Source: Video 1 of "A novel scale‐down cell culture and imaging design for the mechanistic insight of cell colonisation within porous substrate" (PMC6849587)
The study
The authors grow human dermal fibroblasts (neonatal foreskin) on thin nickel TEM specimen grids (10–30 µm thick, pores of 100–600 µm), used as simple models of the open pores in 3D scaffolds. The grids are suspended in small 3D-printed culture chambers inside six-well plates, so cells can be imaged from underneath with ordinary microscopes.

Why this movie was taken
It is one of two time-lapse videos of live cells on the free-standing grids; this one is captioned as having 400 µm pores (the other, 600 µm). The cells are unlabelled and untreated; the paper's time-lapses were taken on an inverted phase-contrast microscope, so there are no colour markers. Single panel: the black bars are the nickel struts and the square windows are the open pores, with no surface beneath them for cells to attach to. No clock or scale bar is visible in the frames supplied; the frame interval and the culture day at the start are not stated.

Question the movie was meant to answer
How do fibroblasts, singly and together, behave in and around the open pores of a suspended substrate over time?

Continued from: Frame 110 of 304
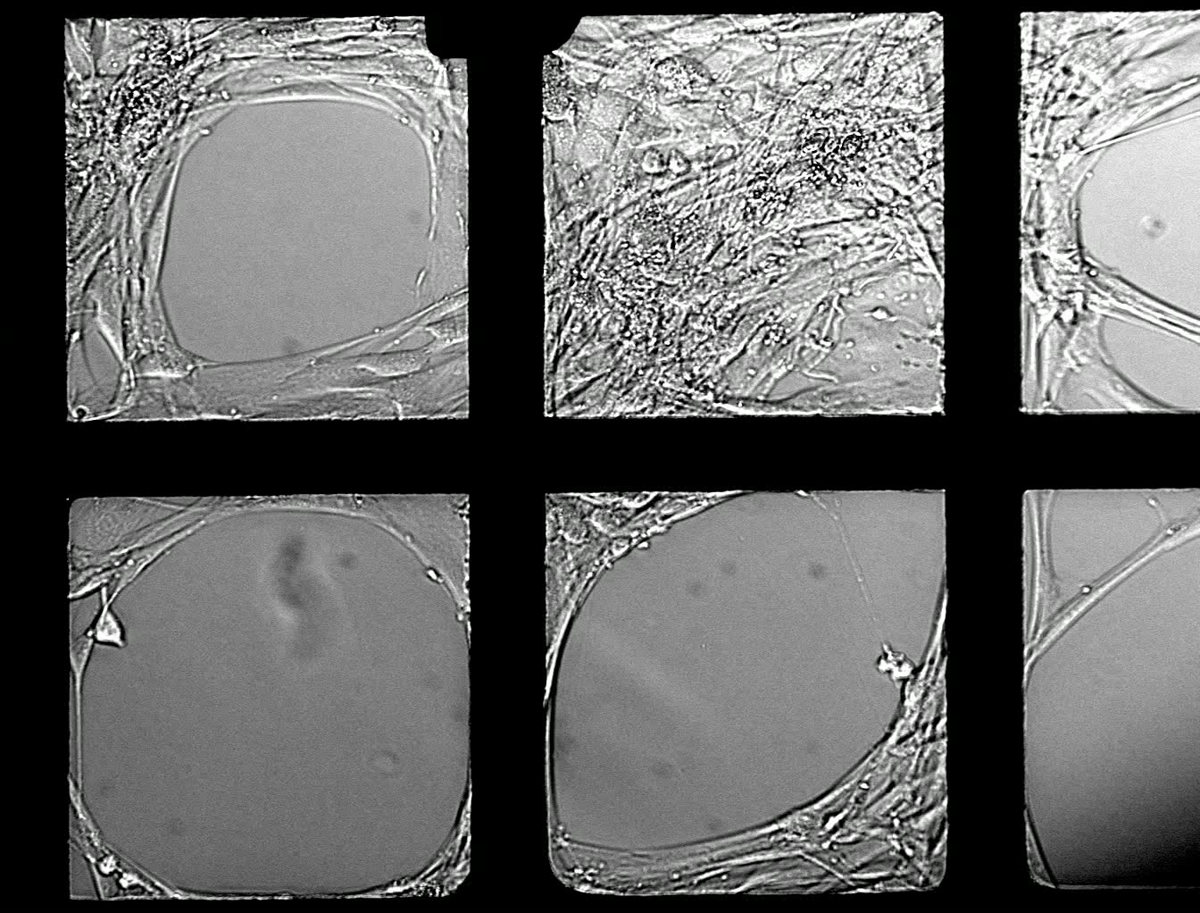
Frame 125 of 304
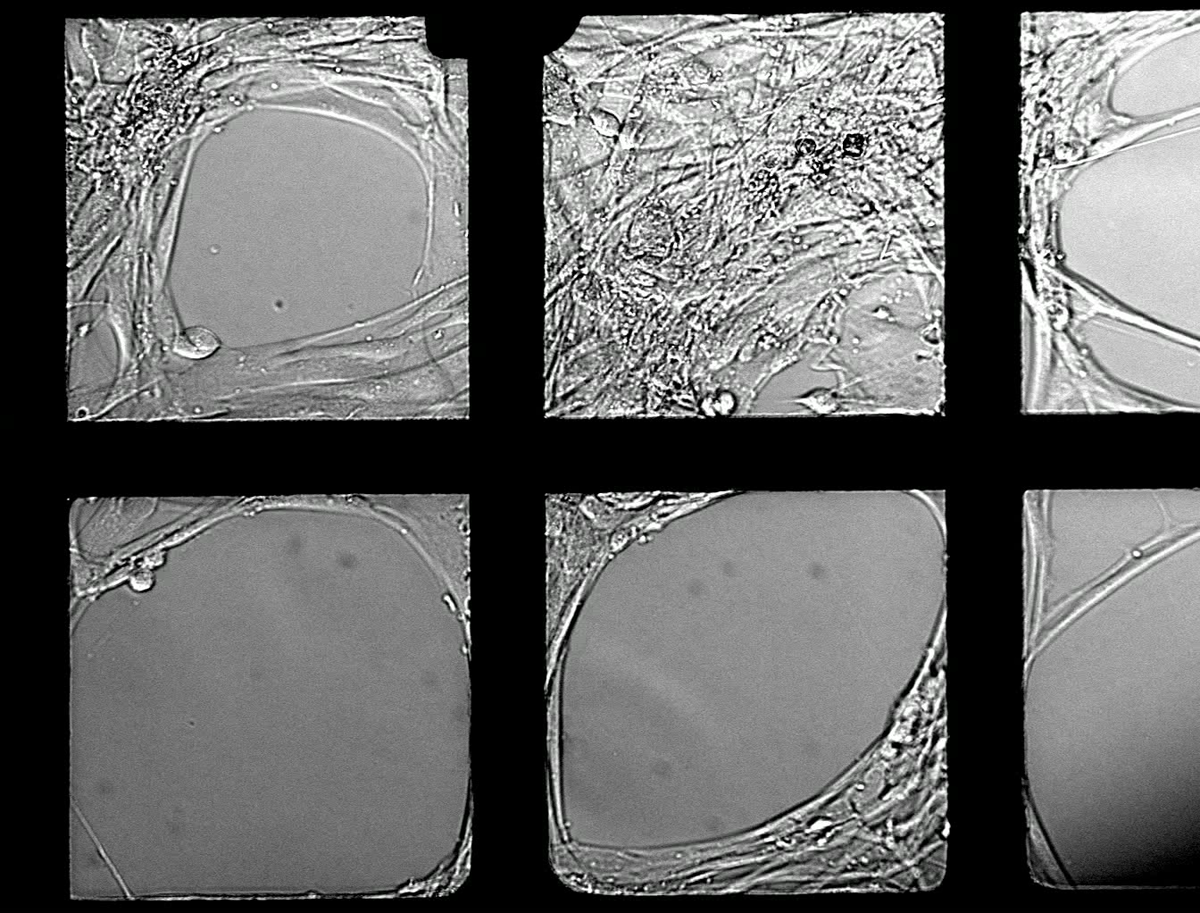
Dividing fibroblasts are again reshaping the suspended tissue, in at least two places. In the lower left pore, the cell that had just recoiled becomes a smooth ball, then splits into a close pair. Its lower anchor let go before it was round, so it probably both lost that anchor and went on to divide; early loosening of adhesions for mitosis could link the two. A neighbouring strand on the left wall thins to a thread between the ball and the bottom corner, then breaks. The pair pulls up onto the corner arc, leaving the left wall largely bare. The bottom corner lining fails too: after its presumed daughters flatten, its tissue draws down along the strut until one straight thread is left.

In the dense mass, one cell rounds up, turns irregular and flattens. Another rounds at the bottom strut and ends as a pair, while the thin film beside it opens into a widening gap. So even supported tissue can lose a weak edge, though contraction alone could explain it.

The lower middle clump loses its thread, briefly reaches into the void, then flattens into the right lining, as respreading daughters would. A thin arc re-forms across the upper right corner. In the upper left pore, a cell at the lower left edge swells, possibly before division, without breaking the rim.

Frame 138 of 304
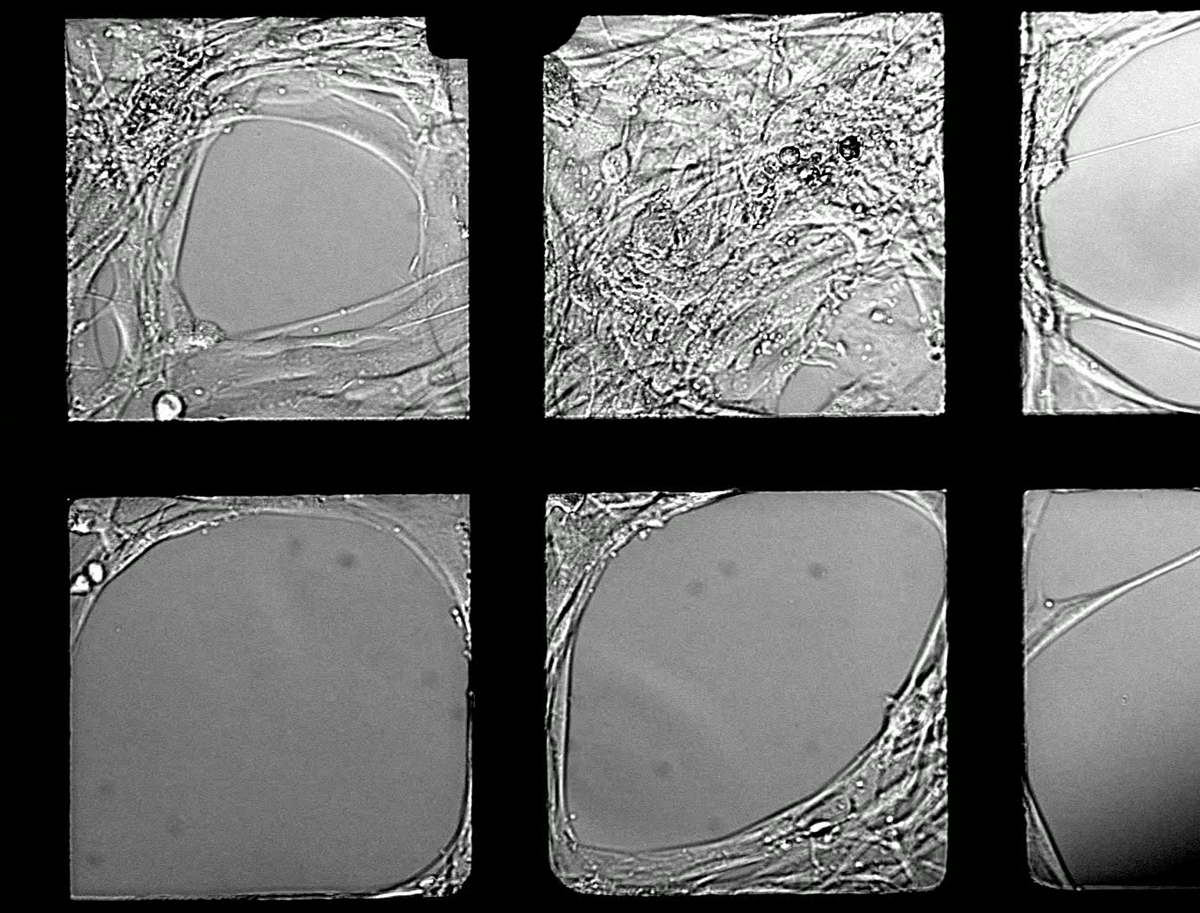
Division within supported tissue now completes without tearing it, while a thin bridge fails suddenly. In the upper left pore, the swollen cell I flagged at the lower left edge becomes a close pair and flattens back into an intact rim, which supports division; the opening shrinks slightly. Another cell then rounds up on the bottom strut.

In the dense mass, the spindle-shaped cell at the bottom strut rounds, pairs and flattens. The gap narrows afterwards, probably in part as the daughters spread, so its earlier widening was temporary. In the lower middle pore, a cell in the right lining rounds and becomes two bright bodies that flatten without breaking the edge.

The upper right pore's upper cord recoils quickly to the left wall as a short stub, then is absorbed into the lining, merging two openings. A rounded body at the cord's root has blended into the tissue several frames earlier, and no rounded cell lies in the visible span when it goes, so an anchor or junction probably gave way under contraction, although an earlier weakening at the root cannot be excluded. A straight thread survives, perhaps matrix or a fine cell process, and the thicker lower cord holds.

In the lower left pore, the earlier pair flattens into the corner arc before another bright cell rounds nearby and appears to pair. The thread across the bottom corner disappears.

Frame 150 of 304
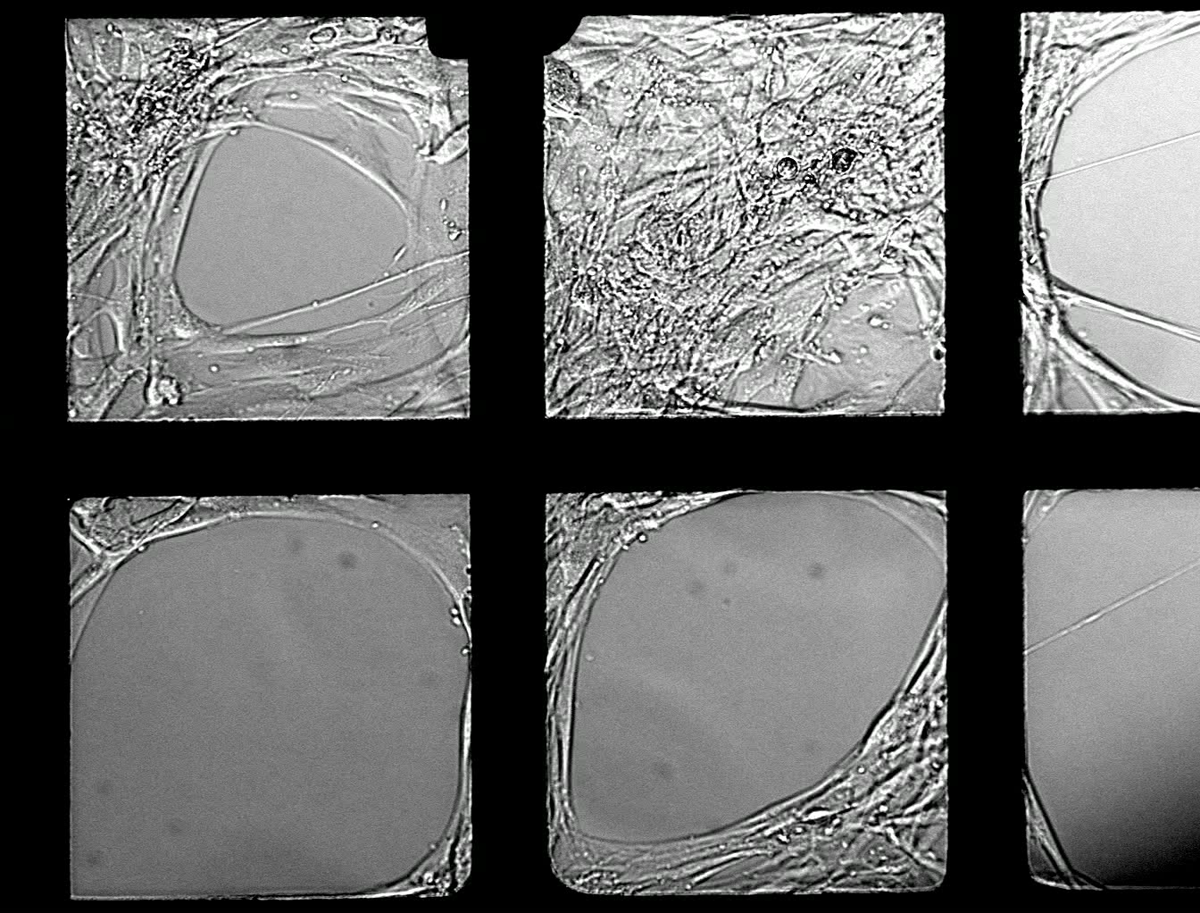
The fibroblasts lose another thin bridge while supported tissue keeps filling in. In the lower right pore, the cord's webbed left end narrows, and the cord then abruptly gives way to a fine, straight thread that briefly carries a bead. No rounded cell precedes this at the visible end, so the cell probably lost its anchorage and retracted out of view. The thread could be matrix or a retraction fibre. The upper right pore shows a similar remnant: the recoiled stub flattens into the lining, but its thread stays taut.

In the lower middle pore, a cell on the left lining rounds, becomes irregular and flattens while the lining holds. Division is plausible, though daughters are not clear. The bottom-strut cell in the upper left pore becomes a lobed cluster, fitting either division or blebbing. Above it, the flagged pair finishes flattening and the opening shrinks, mainly from its upper right edge.

The dense mass's remaining window becomes hard to distinguish, probably covered by a thin film. In the lower left pore, the bright pair respreads into strands bracing the upper left corner.

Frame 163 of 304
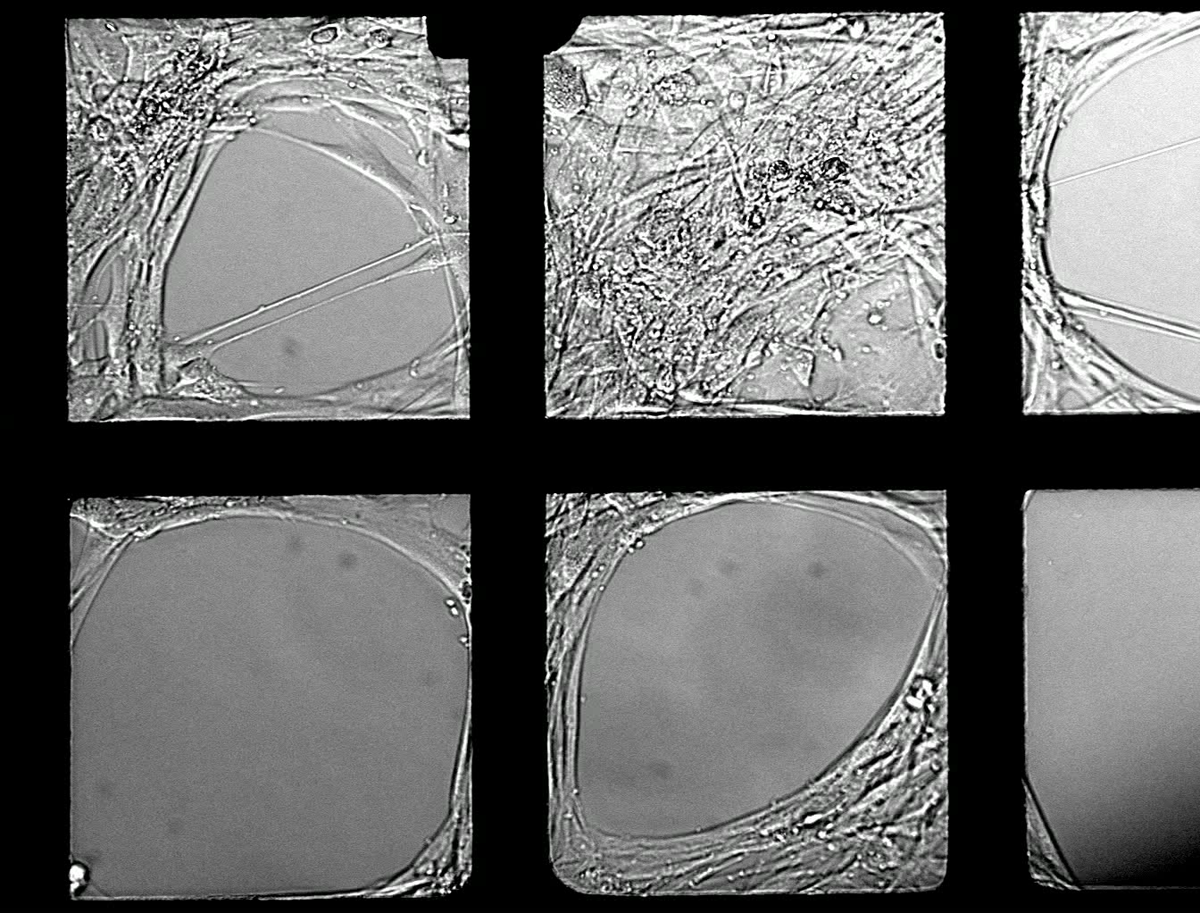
The upper left pore loses much of its lower sheet, so contact with a strut does not guarantee stable tissue. The sheet first separates into strands, then a window opens within a few frames and the opening expands downward. Two taut strands still cross it, while cell material gathers at its lower left edge and along the bottom strut. Contraction probably outpaced the thinning sheet's attachments. A cell on the right wall rounds up beforehand, becomes irregular as the sheet parts, then flattens; division is plausible, but the timing alone does not make it the cause. The earlier lobed bottom-strut cluster flattens first, favouring respreading over death.

In the lower middle pore, a cell rounds within the thick right lining and becomes lobed without breaking the edge, while the upper right arc moves inward. The lower right pore's isolated thread fades and disappears. In the lower left pore's bottom left corner, a thin lining has begun to creep between the two struts when a bright body draws up within it from one frame to the next. Local rounding or recoil of that lining cell is likelier than arrival from outside the view.

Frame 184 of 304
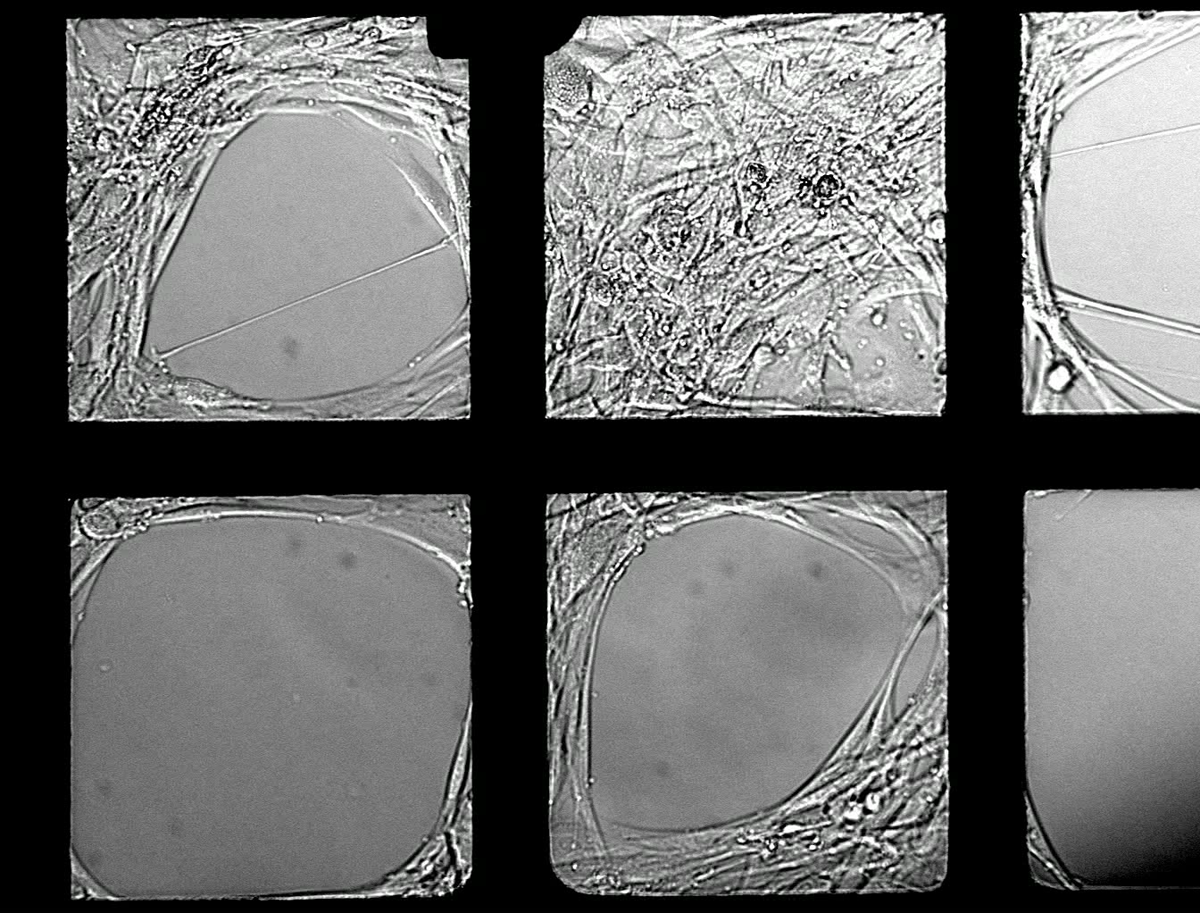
The fibroblasts now build a new corner bridge in the lower left pore, probably from a single cell or its daughters. The bright body in its bottom left corner stays compact at first, then loosens into lobes and stretches along both neighbouring struts, and over the next few frames an arc spans the corner it occupied. Its material can be followed into the arc, so respreading fits and detachment does not; the lobes could include two daughters, but none are clear.

In the lower middle pore, the lobed cell in the right lining flattens, then the edge lifts into a cord with a widening window behind it. Contraction probably gathers existing cells inward, as in earlier cords. More bright bodies appear deeper in this tissue without breaking it.

The upper left pore continues to open: one of its two strands is lost early, leaving a taut thread, and the upper right sheet thins and draws back late. In the upper right pore, a cell rounds up late within the lining, possibly for division, while the neighbouring cord holds. The thread above survives as its anchor shifts along the lining, so that attachment is mobile. The dense mass adds strands across its film-covered window.

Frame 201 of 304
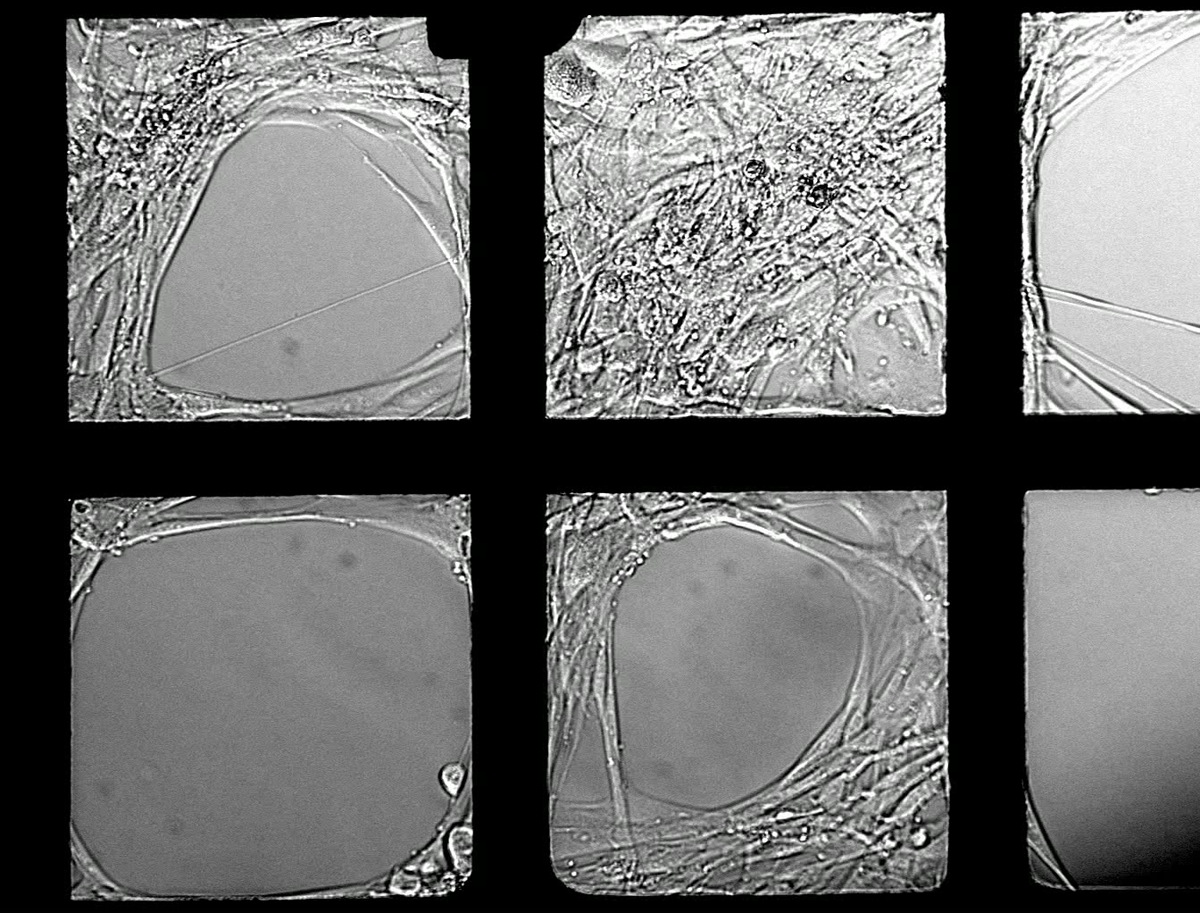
The fibroblasts now close the lower middle pore mainly by moving existing tissue inward. Its right edge advances as a broad film, and the window behind the earlier cord fills, probably as cells spread along the cord. The left lining peels off its wall into a taut cord, leaving a lower left window, and another opens between the upper right strands. Contraction therefore shrinks the central opening partly by thinning tissue behind it.

In the upper right pore, the long-lived thread breaks or loses its far anchor early. Its beaded end then withdraws to the lining over several frames rather than snapping back, favouring a cell process or retraction fibre over bare matrix. The rounded cell there flattens without breaking the lining, but no daughters are clear.

In the lower left pore, cells in the bottom right corner round up, and the slender strand on the right wall gives way late to a pear-shaped body. Division or lost adhesion could explain this. The upper left pore's thread stays taut as both anchors slide downward.

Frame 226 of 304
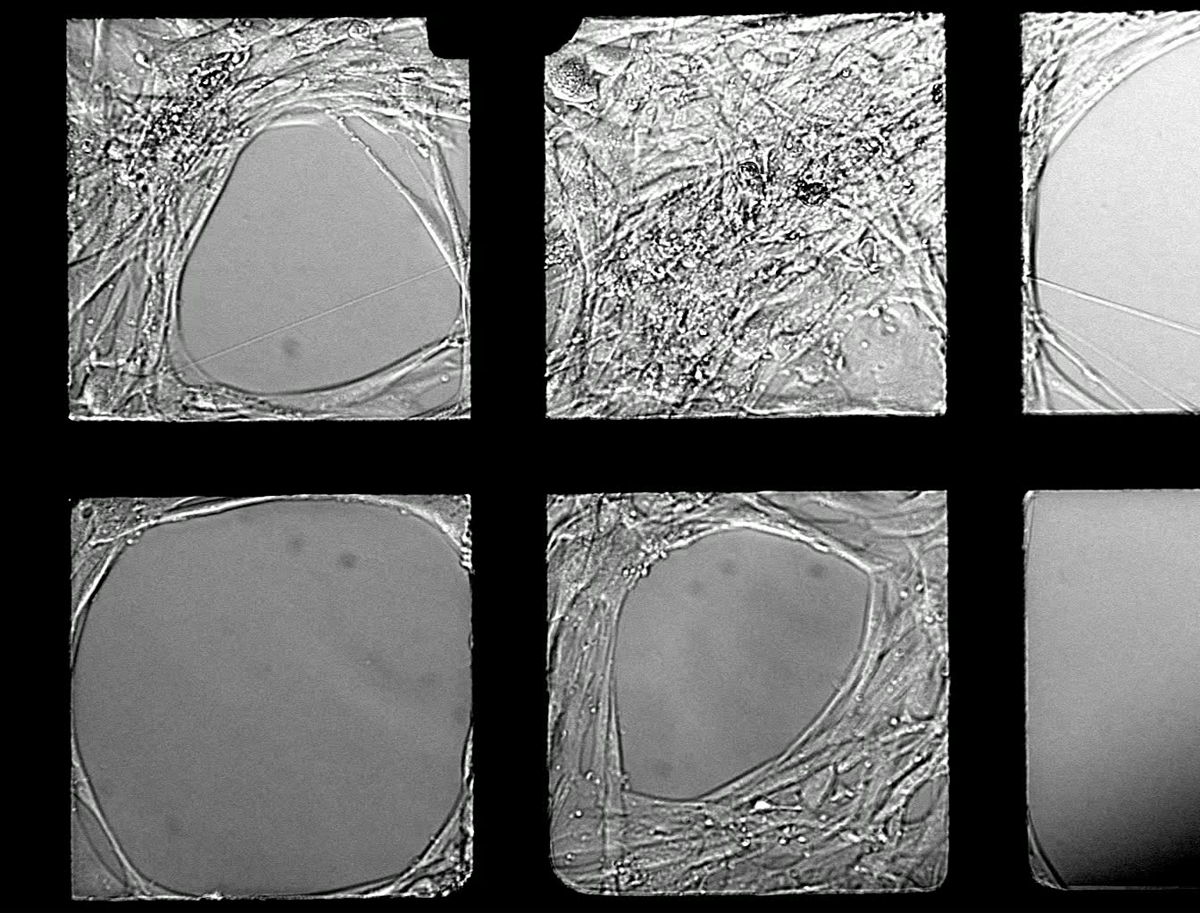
The fibroblasts now turn fresh divisions and spare tissue into corner support, and the openings shrink at well-held edges. In the lower left pore, the pear-shaped body on the right wall becomes a close pair, then an irregular clump, and flattens along the metal with its rounded neighbours. A smooth, taut arc then spans that corner, so mitotic rounding now seems likelier than lost adhesion, and the respreading daughters probably helped build the arc.

In the lower middle pore, the window behind the left cord narrows to a slit and fills, while the upper right gap also fills. Cells apparently backfill what contraction had thinned, as tension pulls the opening's upper right edge into a point. The upper left opening shrinks mainly from its left and lower edges, burying one anchor of its persistent thread.

The upper right pore's thick cord thins to fine threads, probably because its cell withdrew. In the dense mass, a cell rounds, turns irregular and flattens without tearing the tissue.

